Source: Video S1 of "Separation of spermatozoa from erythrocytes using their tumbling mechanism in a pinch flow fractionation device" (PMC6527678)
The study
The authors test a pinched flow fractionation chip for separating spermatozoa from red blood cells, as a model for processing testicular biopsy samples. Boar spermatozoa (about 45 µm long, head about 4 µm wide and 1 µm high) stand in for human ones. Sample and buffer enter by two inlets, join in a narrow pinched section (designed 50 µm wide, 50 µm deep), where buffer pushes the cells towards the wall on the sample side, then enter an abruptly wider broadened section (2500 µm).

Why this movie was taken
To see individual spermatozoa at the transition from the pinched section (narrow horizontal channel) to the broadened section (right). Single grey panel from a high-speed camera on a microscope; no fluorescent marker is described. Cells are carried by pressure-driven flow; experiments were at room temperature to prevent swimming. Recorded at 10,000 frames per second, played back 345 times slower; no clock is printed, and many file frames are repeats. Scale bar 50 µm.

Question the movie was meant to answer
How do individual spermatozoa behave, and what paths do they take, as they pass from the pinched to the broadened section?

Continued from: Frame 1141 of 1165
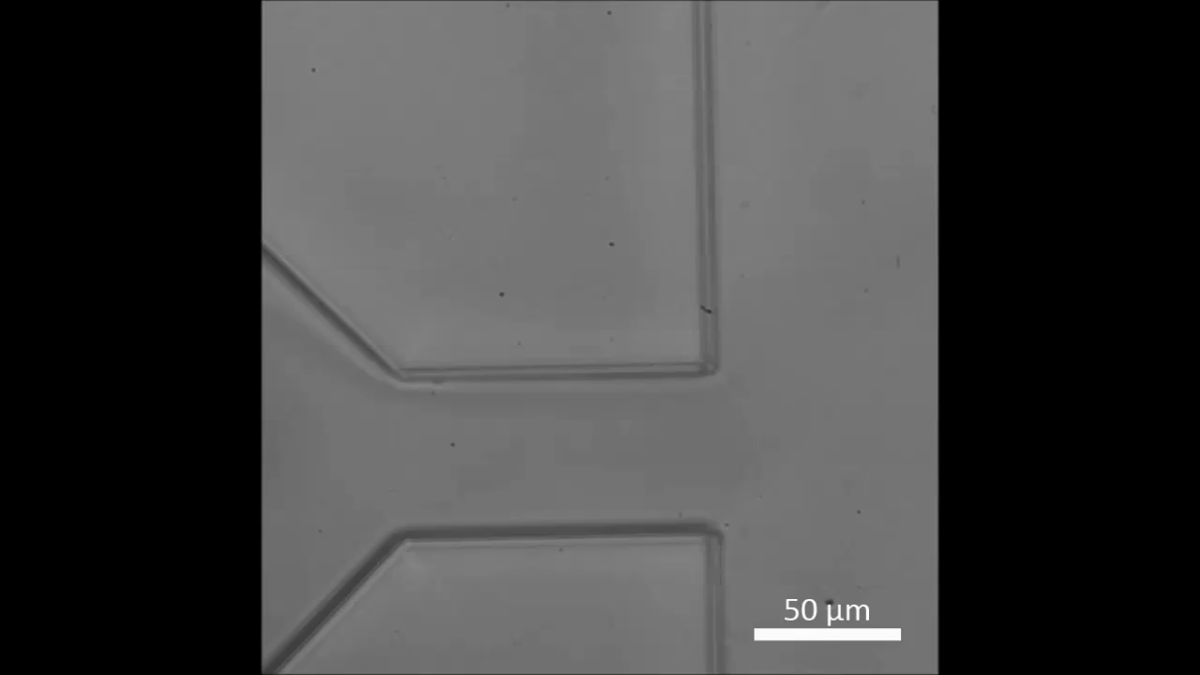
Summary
Boar spermatozoa crossed this chip as flexible bodies carried and turned by the flow. The whole clip spans about 0.06–0.12 s, depending on how many frames repeat, so I use frame numbers. Converging flow carried four sperm along the sample-side wall, lengthwise, but either end could lead. The spreading flow then took them around the corner and along the side wall, where they slowed.

The first sperm entered head first around frame 120, rounded the corner by 220 and left nearly broadside around 310. The second travelled tail first, buckled its tail and tumbled inside the pinch at 395–409, and left head outward around 510. The third entered head first around 800, tumbled beside the side wall at 885–911 and left tail first around 1005. The fourth travelled tail first, tumbled at the exit at 1003–1040 and left head outward around 1115.

Faster flow farther from the wall probably drove the turning, all in one sense, while weakening shear and spreading streamlines probably held the later crosswise postures. Small tailless bodies traced steady flow along both side walls.

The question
The movie answers much of this. Sperm hug the sample-side wall in the pinch, lengthwise to the flow, then turn strongly toward the side wall and rotate by roughly 180–220° overall (frames 177–309, 391–431, 881–911, 1003–1043). Two came head first and two tail first.

Their paths differed with the leading end. Near the edge of view, the head-first cells were both about 28 µm from the side wall, and the tail-first cells about 52 and 43 µm. The tail-first cells swung their heads away from the wall as they tumbled in the pinch or at its exit; the head-first cells turned only around or after the corner. So the effective size is not set by the head alone, and contact with the pinch wall did not fix the lane. With four cells, no visible red cells and no outlets, separation itself remains untested here; the companion movie with red cells marks one sperm running farther from the wall than they do.

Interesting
First, which end leads may set the lane. A leading tail lies in slow wall fluid, so the faster head swings over it and onto outer streamlines (frames 399–409, 1005–1019). Confidence is high for the two tumbles and moderate for the link to lane, since depth also varies; tracking many cells sorted by entry orientation, with detached heads and stiffened tails as controls, would test it.

Second, the second sperm's flagellum buckled into a hook within a few frames (frames 399–405) and straightened afterwards in a stretching orientation, as a passive elastic filament should. Whether it could also beat is unknown: each cell is in view for at most about 20 ms, less than one human sperm beat of about 50 ms (PMC5680276). Longer recordings, or the same flow with demembranated sperm, would test passivity.

Third, sperm heads probably roll edge-on at the pinch wall and show their broad face elsewhere (frames 221, 409, 961). Thickness rather than width might then set how close a head gets. I am moderately confident, because focus also alters contrast; simultaneous side-view imaging or three-dimensional holography would test it.

Fourth, two tailless bodies 2–3 µm across followed the same path, reaching about 15 µm from the side wall, inside every sperm lane (frames 511, 701). They might be cytoplasmic droplets, which boar sperm normally shed within a minute of ejaculation (PMC9759538). The lane is well supported, but the identity is a guess; collecting the wall-side stream for membrane and DNA staining would test it.

